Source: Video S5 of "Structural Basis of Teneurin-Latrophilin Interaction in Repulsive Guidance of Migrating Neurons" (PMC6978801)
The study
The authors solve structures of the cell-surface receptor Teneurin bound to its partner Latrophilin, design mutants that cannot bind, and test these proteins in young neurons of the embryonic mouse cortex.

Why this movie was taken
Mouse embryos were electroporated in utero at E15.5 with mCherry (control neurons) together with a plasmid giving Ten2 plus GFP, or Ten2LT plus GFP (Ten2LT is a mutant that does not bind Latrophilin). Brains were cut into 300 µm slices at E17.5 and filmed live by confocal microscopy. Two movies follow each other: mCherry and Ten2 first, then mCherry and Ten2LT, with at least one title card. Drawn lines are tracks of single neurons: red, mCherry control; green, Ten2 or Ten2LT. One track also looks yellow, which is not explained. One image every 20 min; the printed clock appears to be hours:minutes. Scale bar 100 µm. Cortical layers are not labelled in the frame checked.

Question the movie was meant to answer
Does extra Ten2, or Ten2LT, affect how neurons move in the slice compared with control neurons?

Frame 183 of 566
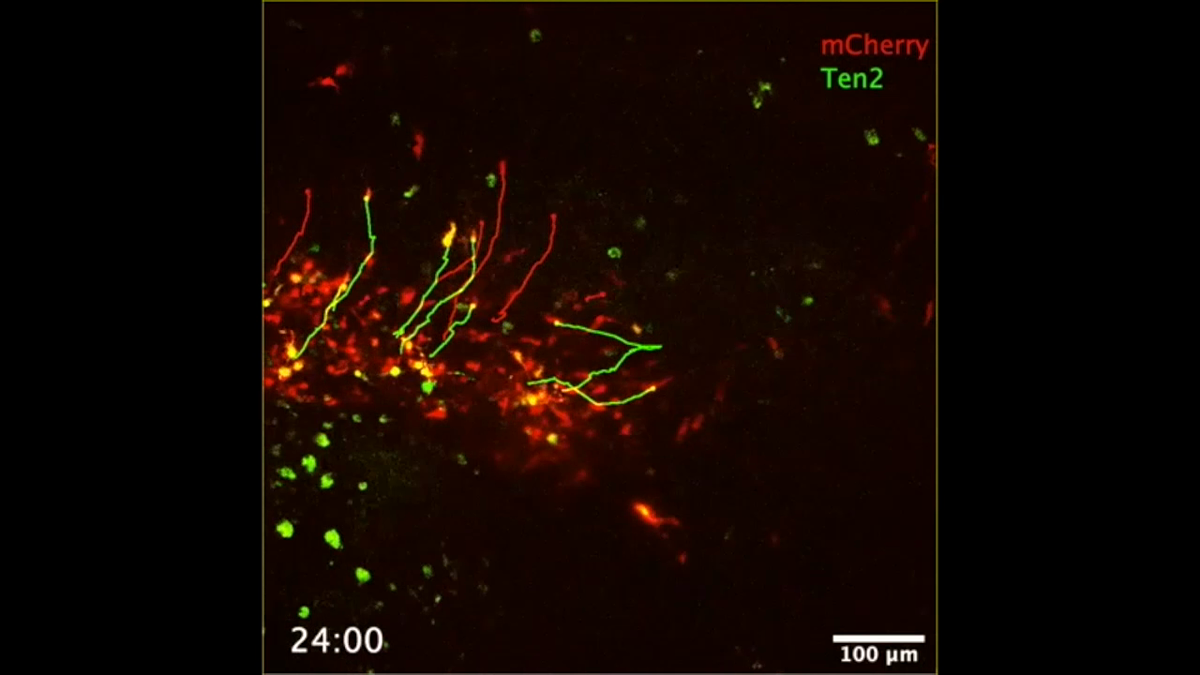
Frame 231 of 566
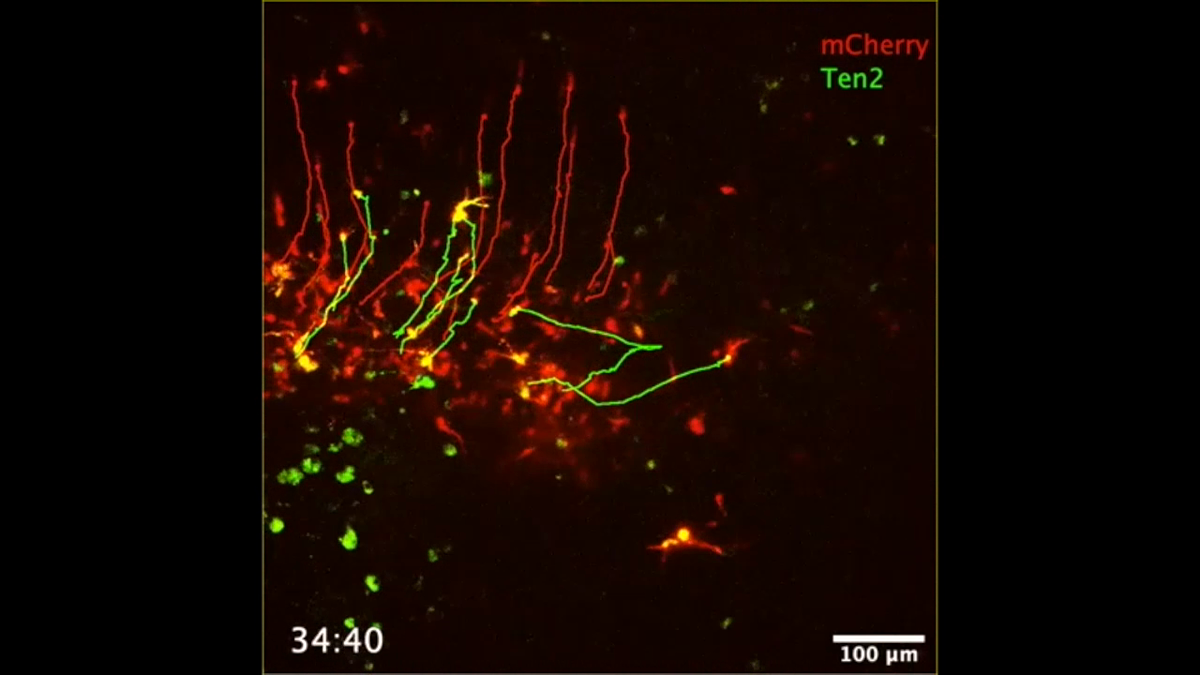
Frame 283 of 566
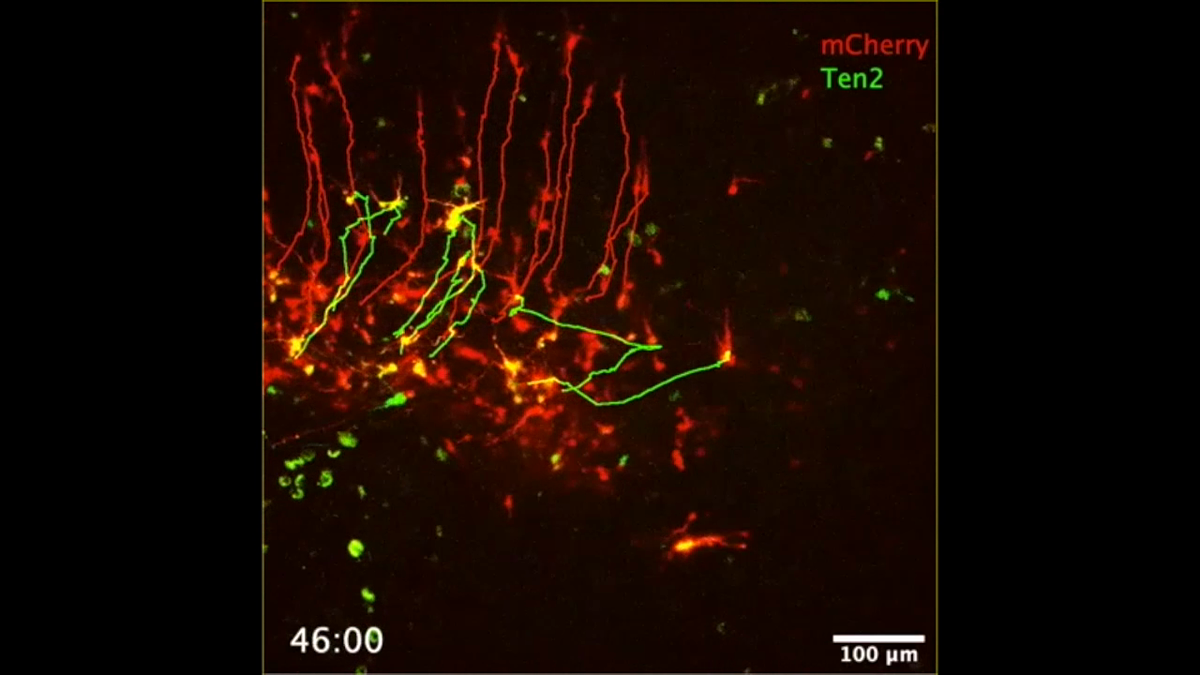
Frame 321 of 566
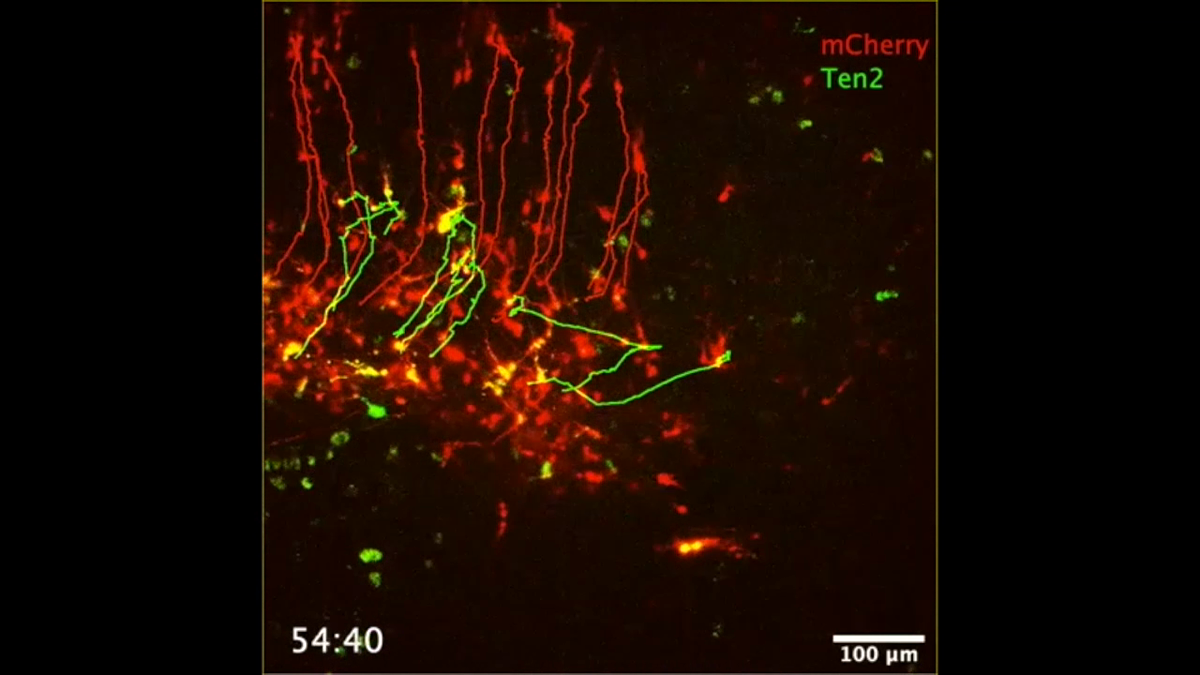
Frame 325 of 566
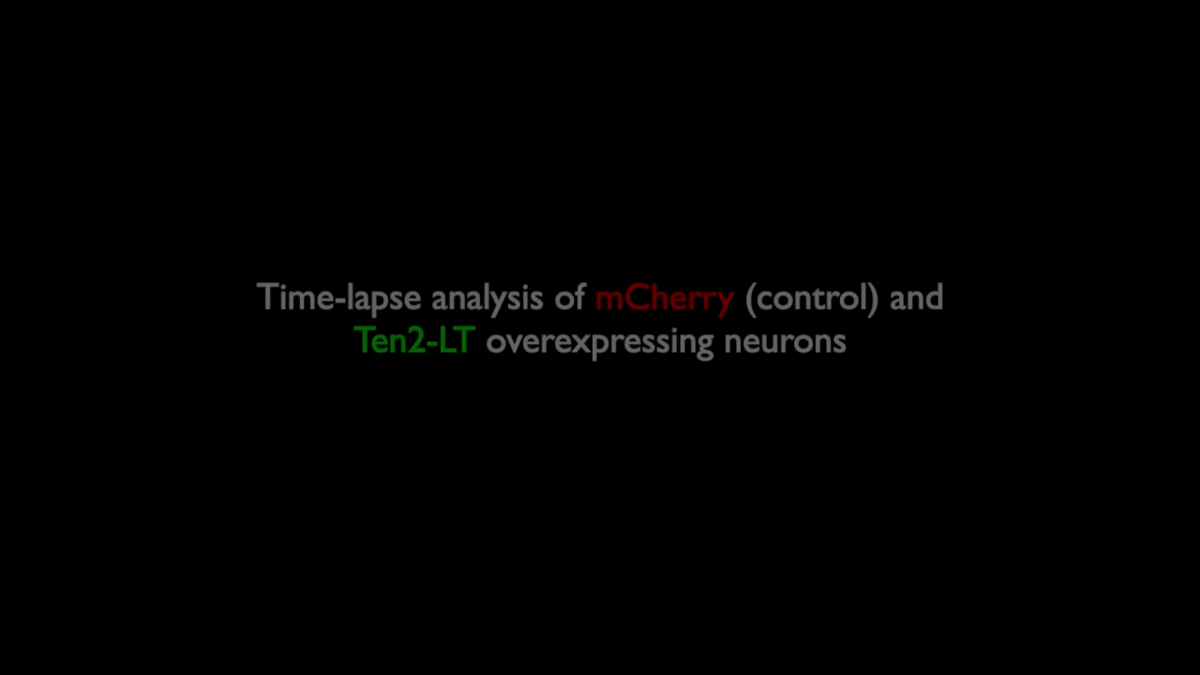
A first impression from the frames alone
Ten2 neurons stall along a shared depth after climbing normally at first. Seen: several Ten2 somata climb at rates overlapping controls until about 24:00. They then stop at a similar depth and stay there to 54:40, while mCherry neurons cross that depth and end almost 200 µm beyond. Cells that started at different times stop close together, so a position-dependent block fits better than a general loss of speed. Inference: Ten2 may meet a local cue there, such as Latrophilin on cells or fibres at a layer border. Ten2-Ten2 adhesion or early differentiation are alternatives. Only a few tracks and one slice support this.

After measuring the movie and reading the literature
Some Teneurin-2 neurons stop below cortical plate
In one mouse brain slice, five of seven followed young neurons with extra Teneurin-2 stopped near the lower border of the forming cortical plate while followed control neurons passed it, and the source paper's own figure already draws and averages this stop.

What cannot be tested comes first: there is no second Ten2 slice in the movies, no 3D position, and no stain for Latrophilin or layers in this slice. The tracks were picked by the authors and I read their tips by eye.

Neurons of the embryonic cortex must leave the intermediate zone and enter the cortical plate. Of seven radial Ten2 tracks in the left half, five end within 33 µm of one another and two stop deeper. Tracks on the right run sideways. Drift is about 3 px for the whole field.

'Normal at first' holds for three of five timed Ten2 tracks: 13.6, 15.6 and 20.6 µm/h, against 11.3-23.3 in three controls. The other two managed 8.5 and 4.5. The paper's mean curve for 40 Ten2 neurons is also shallower than control from time zero, which speaks against a normal climb as the general rule.

Three Ten2 tracks slow together at about 24 h, so clock time had to be checked. Three of three timed controls crossed the same band at 20-25 h, in 1.9-3.8 h each. Two of them paused a little higher, then resumed. Two Ten2 tracks reach the front about 41-46 h. Place fits better than time, on few cells; failure to restart after a pause fits equally well.

Counts of untracked objects are weaker. Beyond the front were 1 of 21 double-positive and 14 of 52 mCherry-only objects (p=0.052); still deep were 14 of 21 and 28 of 52 (p=0.43). Cells left deep are therefore not shown to be a Ten2 effect here.

The paper already shows the main point. Fig. 6E draws this slice: four of five Ten2 tips lie just below the border of intermediate zone and cortical plate, and seven of seven control tips lie above. Fig. 6F averages 40 Ten2 neurons from three experiments, flattening near that border. The words used are slower, and longer in the intermediate zone. Fixed sections contain some Ten2 cells higher in the plate, so the stop is not absolute. Fig. 7 and S7, on loss of Ten2, contain no live tracks.

The molecule is untested. Ten2LT cells mostly cross but are also delayed relative to control, and Latrophilin RNA lies on both sides of the border. The nearest later paper finds the same kind of failure with Ten4, with contributions from Latrophilin and self-binding.

Verdict: a partly confirmed observation, plotted in the source paper. The small remainder is the behaviour of three tracks before they stop.

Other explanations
1. General loss of speed (about 0.2 as main cause): for, Fig. 6F slower from time 0 and Fig. 6G lower mean speed, and D and E slow before the front; against, A-C climbed within control range and then stopped.
2. Clock-time or slice-wide slowdown (about 0.05): for, A-C and two controls slow near 24 h; against, controls crossed the same band at 20-25 h and resumed, and E and F moved later.
3. Failure to restart after an ordinary pause near CP entry: controls R1 and R3 pause and resume. Not separable from the border account with these data.
4. Early differentiation or Ten2-Ten2 adhesion (about 0.15 together): for, stopped cells branch and B and C touch, and Ten4 work finds a role for homophilic binding; against, branching is seen after the stop. Untested.
5. Track selection and projection in depth: could sharpen the front in this movie. The plateau in Fig. 6F also rests on author-tracked cells, so selection is not excluded there.

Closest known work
Nearest: PMC6978801 itself (opened): same slice, stop drawn and averaged; worded as slower migration and delay.
PMC13269823 (passages opened): Ten4 overexpression leaves most neurons in the IZ, failing to enter the CP; apparent rescue about 65% with no-Latrophilin-binding and about 24% with no-homophilic-binding mutant. Same kind of failure; differs in Ten4 rather than Ten2, analysed in tissue at E16.5.
PMC7527468 (passages opened): review; restates the Ten2 delay and the multipolar-to-bipolar switch near the subplate.
PMC4164783, PMC11239934, PMC10957175 (search abstracts only): IZ/subplate transition disturbed through other genes.
Left as new: only that 3 of 5 timed Ten2 tracks climbed at control-range speed before stopping, and that 2 of 3 controls paused and resumed.

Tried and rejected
Automatic arrival-time map from line colour: too broken by overlapping cell bodies. Drift as the cause: rejected. Pure clock-time stop: controls cross the band at the same hours and two Ten2 tracks arrive later. 'All Ten2 cells stop at one depth': 5 of 7 only. Ten2-specific retention in the deep zone from untracked objects: 14 of 21 vs 28 of 52, p=0.43, not supported. Absence from the paper: rejected after Fig. 6E-F.

